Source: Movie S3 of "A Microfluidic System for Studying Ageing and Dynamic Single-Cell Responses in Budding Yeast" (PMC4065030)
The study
The authors build a microfluidic device (ALCATRAS) for long time-lapse imaging of single budding yeast (Saccharomyces cerevisiae). Medium flows constantly through an array of traps. Each trap is two PDMS pillars running from the chamber ceiling to the glass floor, with a gap that is wide upstream and narrow (about 3 µm) downstream; flow pressure holds a cell against the gap.

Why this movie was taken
It is part of the basic description of how the traps work. It shows one trap with a mother cell whose bud is on the top (upstream) side, facing the flow. Single panel, transmitted light (apparently DIC), no fluorescent marker visible. In the paper's trap diagrams, flow is from top to bottom. Strains come from the yeast GFP collection (S288C background), but the strain here is not stated. Chamber at 30°C. 34 frames; frame interval and scale are not given, nor which of the two device versions was used.

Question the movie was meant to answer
What happens over time to a mother cell in the trap and to a bud that forms on its upstream side?

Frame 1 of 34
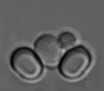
A budding yeast mother cell sits wedged between two PDMS pillars, held there by medium that, going by the paper's diagrams, flows from the wide side of the trap toward the narrow one. Her rounded body fills the opening and narrows into the gap, so her stiff but elastic wall, inflated by turgor, is probably bearing the flow pressure.

In budding yeast generally, Cdc42 picks one cortical site, actin cables carry secretory vesicles there, and a septin ring marks the neck. Growth goes mostly into the bud while the mother changes little in size. After nuclear division, the neck closes and enzymes digest the septum, freeing the daughter.

Here the bud is already well grown, about two-thirds of the mother's width, which suggests a cell well past bud emergence. It lies on her upstream shoulder, close to one pillar. The neck itself is not resolved and no nucleus is marked, so I cannot tell whether the two still share cytoplasm or have already divided and are merely touching.

The test is whether the mother stays seated through successive divisions, and whether flow carries off an upstream daughter or instead presses it into the trap. If haploid, as in the GFP collection, she would probably bud next to her previous site, again upstream.

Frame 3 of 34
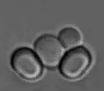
The bud is taking nearly all the visible growth while the mother, still wedged in the gap, keeps about the same size. It enlarges in two similar steps, from about two-thirds to roughly four-fifths of her width, which for a sphere would nearly double its volume. Its rim also comes into sharper focus, so that figure is approximate.

This favours a bud still attached and fed by the mother over a separated daughter, though a new daughter also grows and the neck remains unresolved. The bud stays round, as expected after the switch from tip-directed to isotropic growth, when secretory vesicles deliver membrane and wall-building enzymes over the whole bud surface and turgor stretches the new wall.

With the mother on one side and the pillar on the other, the bud expands mainly upstream and outward along the pillar. Flow has not dislodged it; the neck, if intact, and the pillar beneath probably both hold it in place.

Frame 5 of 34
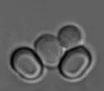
The bud continues to add volume while the mother stays seated and keeps her size. Its far wall advances upstream in two small steps, but its width against hers hardly changes, at about four-fifths. The supporting pillar and the mother probably set this direction: surface growth may still be spread over the whole bud, with the only free room lying upstream, though some lifting off the pillar could add to it.

The junction changes as well. The straight, dark boundary between the two cells gives way to a small rounded dark patch at the bud's base, in the corner next to the pillar. It could be the neck region coming into view as the bud rounds up, or the two curved walls overlapping in depth. A new bud from the mother beside this one is also possible, and would mean division has already happened. If it is a new bud, the patch should enlarge. Neither cell has visibly separated, and flow still does not carry the upstream bud away.

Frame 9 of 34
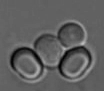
The bud keeps filling out and is now nearly as wide as the mother, with roughly two-fifths as much volume again if treated as a sphere. She stays seated at almost constant size, still longer than the bud because she extends into the gap. Most of the bud's gain comes early, then growth is slower, as expected near the end of a budding cycle, though a newly separated daughter could look the same. It now widens along the pillar as well as upstream, consistent with wall being added over its whole surface.

The small dark patch at the bud's base vanishes instead of enlarging, so it was not a new bud; overlapping walls are more likely. A smooth, curved boundary replaces it, but that alone cannot show whether a septum has closed the neck. Faint pale areas shift inside the bud, perhaps a vacuole, though nothing marks it.

Even at this size, flow leaves the bud resting between mother and pillar.

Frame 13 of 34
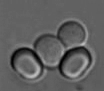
The bud goes on enlarging, by about 7% in diameter, or roughly a quarter more volume for a sphere, and nearly equals the mother's width above the gap. Growth is slower than at the start but has not stopped: the bud gains a little in each step and almost levels off only in the last one. That fits a bud approaching the end of its cycle, although a daughter already divided from the mother and growing in early G1 could look the same.

The newer change is on the mother's side. Her shoulder facing the bud and pillar rounds out, mostly in the last step, and narrows the small space where the three meet, while her lower end stays seated in the gap. She may be swelling slightly, or turning or settling as the larger bud pushes on her under flow; a small focus shift could add to it, as the pillar edges also sharpen. A new bud starting in that corner is possible, but no separate outline shows.

The contact line is now a more continuous dark edge, which would suit two complete walls, but it does not prove division. The faint pale area inside the bud drifts and fades, so it marks no stable structure. Flow still does not remove the bud.

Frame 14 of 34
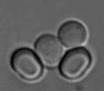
The mother's shoulder rounding does not last. The pocket where she meets the bud and pillar opens again in a single step, while her far edge and her tip in the gap hold their places. A turgid, stiff wall would not normally lose real growth this quickly, and the pillar edges lose contrast in the same step, so a focus shift probably explains most of both changes. A small resettling of the mother could add to it, but she shows no clear lean. Swelling or a new bud therefore has little support from this shoulder, although a slow widening underneath is not excluded.

The bud's outer edge advances slightly along the pillar, by about a thirtieth of its diameter, within the slow growth of recent frames, so growth and a small displacement cannot be told apart. Mother and bud remain in contact along a dark edge, with the neck unresolved, so division is still unproven, and the flow still leaves the bud in place.

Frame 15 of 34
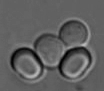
The bud is being shifted outward along the pillar more than it is growing. Its inner and outer edges both move away from the mother by roughly a twentieth of its diameter, while its size hardly changes. At the same time the mother's shoulder advances toward it and closes most of the pocket beside the pillar, so she is probably pushing the bud.

Her opposite edge and her tip in the gap stay put, so she has not simply slid sideways. The shoulder's fullness has come and gone with small focus changes, but a shoulder that advances together with the bud's displacement is stronger evidence of a real change. Her wall may be bulging where the septum is being digested, she may be enlarging after division, or she may be turning under flow. A new bud hidden there is also possible, but no separate outline shows.

The two cells still touch along a dark edge. The bud's movement and its pause in growth would suit a separated daughter, or one pivoting on an intact neck. Flow still presses it onto the pillar and does not carry it off.

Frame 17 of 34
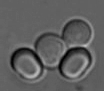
The mother's shoulder keeps pushing outward and the older cell is displaced ahead of it, with no further growth of its own. It moves along the pillar by about an eighth of its diameter, in two similar steps, while its width stays the same. A bud that has stopped enlarging and slides as a whole is better explained by a daughter that has divided and is coming loose than by continued bud growth, although pivoting on an intact neck is not excluded. The mother's upstream edge also rises slightly and her far side begins to shift, so she is probably turning as well as bulging.

A second curved contour inside her shoulder sharpens into a thin crescent that runs parallel to her edge. It is a long line rather than a small rounded outline, so it is more likely her own curved wall, seen at another depth as the contact with the daughter peels open, than a bud. A new bud just starting out of focus remains possible. If haploid, she would be expected to place one close to the last division site, where a separate, enlarging outline would reveal it. Her tip stays seated, and the older cell still rests against her and the pillar.

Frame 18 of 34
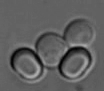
The older cell is being pushed further outward along the pillar and has probably tilted or lifted in depth. Its inner edge moves away from the mother by about a twentieth of its diameter, and its far rim loses contrast, while the pillars look the same, so a focus change of the whole field is unlikely. A cell on a loosened contact could shift this way, which suits a divided daughter, though a flexing neck could allow it too.

The mother's shoulder follows it outward and fills more of the corner beside the pillar. The crescent inside the shoulder does not become a separate bud outline; it shrinks to a short line near the contact. A small bud growing partly above or below her could still be pushing, but the mother also shifts slightly toward that pillar, so some resettling contributes and the new bud remains unconfirmed.

Her tip stays in the gap, and the flow has not yet removed the daughter.

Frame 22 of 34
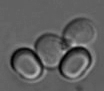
The mother is now very probably growing a new bud in the corner between her shoulder, the older cell and the pillar. A short dark edge thickens there first, then becomes a mottled patch that enlarges over the last two steps, to about a third of her width by the end. This steady growth is what the first, vanishing patch lacked, though no clean outline shows, probably because the bud overlaps both cells in depth. Debris caught in the corner, or a bud from the older cell, remains possible.

The mother leans slightly toward the opposite pillar and her shoulder flattens, as if a growing wedge were pressing on her. The older cell stops moving outward and looks a little broader and more oval, from growth, tilt or both.

If the bud is hers, the older cell is a divided daughter, and the new site lies near the last one, as in axial budding. Flow has removed neither cell, and her tip stays seated in the gap.

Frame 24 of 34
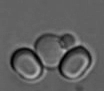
The first daughter has left the trap, and the mother keeps her new bud in its place. Just before leaving, the daughter's far side extends outward along the pillar while the bud's patch in the corner enlarges; by the next frame she is gone. The bud probably levered her off the mother and pillar until drag from the flow overcame the remaining adhesion, though the departure itself falls between frames. In traps of this type daughters are known to leave either through the gap or to the sides, helped by the way the trapped mother diverts the flow [PMC12491530]. The loss shows that the two had separated, with septum digestion complete, but not when they divided.

With the daughter gone, the bud has a clear round outline about half the mother's width. It stayed with the mother, so debris or a bud from the daughter is now very unlikely. The bud sits on the same shoulder as the last one, as axial budding predicts. The mother's tip has not moved in the gap, so flow removed the upstream daughter without unseating the mother.

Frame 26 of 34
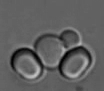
The mother is again putting nearly all visible growth into her bud, which enlarges over both steps from about half to two-thirds of her width. For a sphere that would roughly double its volume, while she keeps her size and her tip stays in the gap. With the first daughter no longer blocking it, the bud expands upstream and outward along the pillar, staying rounded on its free side. That suits vesicle delivery spread over its surface, with turgor stretching the new wall.

The bud's inner edge also shifts outward and the mottled overlap with the mother shrinks to a dark boundary. Growth against the mother and pillar is probably making the bud pivot at its neck, still unresolved, into a clearer side view, so some apparent growth may come from that turn.

The bud now matches the first bud's relative size at the start, so one budding cycle takes roughly 25 frames. Flow has not dislodged it, as expected if it is still attached.

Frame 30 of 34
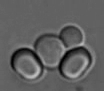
The mother keeps feeding growth into her second bud, which widens from about two-thirds to three-quarters of her width, roughly half as much volume again or more for a sphere. She stays nearly the same size, with her tip fixed in the gap. The bud expands mainly upstream and outward along the pillar, while its base stays in the corner. It gains about 5% in diameter in each of the first three steps and clearly less in the last; the slowing could mean the cycle is nearing its end, though changing tilt could mimic it.

The mottled overlap resolves into a smooth dark contact line, and the mother's shoulder becomes fully outlined. The two cells probably overlap less in depth as the bud expands away from her, as the first bud may have done when its patch vanished, so this is not evidence of a closed septum.

The bud's retention is only weak evidence of attachment, since the first daughter probably also stayed for some time after division. Her successor enlarges a little more slowly from a similar size, so the 25-frame cycle is only approximate.

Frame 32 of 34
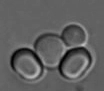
The second bud is shifted outward along the pillar, away from the mother, with almost no growth. The step before shows slight enlargement at most; then both its inner and outer edges move by nearly a tenth of its diameter, while its width barely changes. Its base pulls out of the corner and rounds up, and the mother's shoulder follows into the space, while her opposite edge and tip stay in place.

The first daughter's displacement began the same way: growth levelled off, then the mother's shoulder advanced and the cell moved as a whole. The repeat favours a divided daughter being loosened as the septum is digested, with the mother's wall bulging under turgor. An attached bud pivoting on its neck remains possible, because this bud is still only about three-quarters of her width and moved much sooner after reaching two-thirds than the first did. No new bud outline shows on the mother's shoulder. The two cells remain in contact along a dark edge, and the flow has not carried the bud away.

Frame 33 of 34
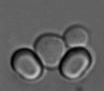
The second bud has shifted in depth and slid a little further outward, and now rests more squarely on the pillar. Its edge contrast changes in one step from a bright outer rim to a dark upstream edge like the mother's, while she and the pillars change little, so the bud itself moved or tilted rather than the focus.

The first daughter went through the same sequence: growth levelled off, the mother's shoulder pushed outward, the cell slid along the pillar, and then its rim changed abruptly. That daughter was later shown to be separate, so this one has probably divided too, with septum digestion loosening the contact so that it can roll onto the pillar. In the paper's movie of a downstream-budding mother, daughters also change rim contrast abruptly, at about the time the next bud comes into view. A bud swinging on an intact neck remains possible, because the two still touch along a dark edge and the neck is unresolved. The changed rim makes a small size change unreadable.

No new bud shows on the mother, but none was clear at this stage of the first daughter's displacement either, so a small one hidden in the corner cannot be excluded. Flow has not removed the second daughter.

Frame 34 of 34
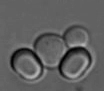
The second bud stays where it came to rest, between the mother's shoulder and the pillar, with no clear growth. It keeps its dark upstream edge and a width of about three-quarters of hers, so the last shift was a lasting change of position rather than a one-frame flicker. The first daughter also held such a pose for several frames before she was lost. A divided daughter pressed there by flow is therefore the likelier reading, but a bud on an intact neck would hold still too, so its division stays unproven.

The mother remains seated with her tip in the gap and shows no new bud. Her shoulder stays as full as it became when the bud was displaced. A small dark spot inside her, seen only here, could be a vacuolar granule, but nothing identifies it.

Over the movie, she kept her place while one upstream daughter left, probably pushed out by the next bud until flow took it. Whether the second leaves the same way lies beyond the last frame.

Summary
Budding yeast put most growth into the bud, then separate the daughter by closing the neck and digesting the septum. Here the mother stays wedged between the pillars for all 34 frames, her tip fixed in the gap. Her first bud, on her upstream shoulder, grows from about two-thirds of her width at frame 1 to nearly her full width by frame 13, and stops enlarging at about frame 14. From frames 14 to 18 her shoulder advances and the first cell shifts outward along the pillar; at frame 18 its rim contrast changes abruptly as it tilts or lifts. A new bud in the corner between mother, first cell and pillar appears at about frames 20 to 21 and is convincing by 22. Between frames 23 and 24 the first daughter disappears, probably levered off by this bud and carried away by flow. The second bud, on the same shoulder, reaches about two-thirds of the mother's width at frame 26 and levels off at three-quarters by about frame 30. At frames 32 and 33 it repeats the first daughter's shift and rim change, so it has probably divided, but it remains in the trap at frame 34. Real times cannot be given without the frame interval.

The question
The movie answers this partly. The mother clearly keeps her place, even when the upstream daughter is lost. That daughter stays against mother and pillar until the next bud has grown beside it, then is gone by frame 24, so an upstream daughter can be removed without unseating the mother. The first outward shift begins before any new bud is visible, so loosening of the contact and the mother's advancing shoulder probably start the displacement; the new bud and the flow probably finish it. The departure falls between frames, so the balance of pushing and flow is inferred. Daughters in these traps are known to leave through the gap or to the sides, helped by flow diverted around the mother [PMC12491530]. The paper's downstream movie looks alike in one respect: daughters there also stay until the next bud has grown, leaving four or five frames after their rim changes, against six here. Division time is not visible in either. One trap and one upstream departure cannot show how reliable removal is, and in another trap design upstream daughters may accumulate [PMC11657196].

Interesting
First, both visible buds arise on the same shoulder. This suggests axial budding from a site near the last one, and could explain how a new bud displaces its predecessor. I am moderately sure; the pillars may also limit usable sites. Bud-scar staining, or a *bud3* or *axl1* mutant, would test it.

Second, the mother's upper part is roughly a tenth wider in frames 24 to 34 than in the first frames. Her shoulder steps outward twice, at frames 14 to 17 and again at 32, each time as a bud that has stopped growing is displaced. Growth in the unbudded phase and a wall that bulges once the septum is digested could both contribute, though rotation, overlap with the bud and focus weaken this. Confidence is moderate for the repeated step and low for its cause. Volume imaging with Whi5 and septin markers would test it.

Third, the second bud stops at a smaller size, about five-sixths of the first one's diameter, or a little under three-fifths of its volume. From the same starting size it grew only slightly more slowly; it was displaced sooner, with 15 frames between the two rim changes. Either the second budding was shorter, or the first daughter divided earlier than I could see and went on growing while still in the trap. Confidence is low; many traps with septin and nuclear markers and known intervals would tell.

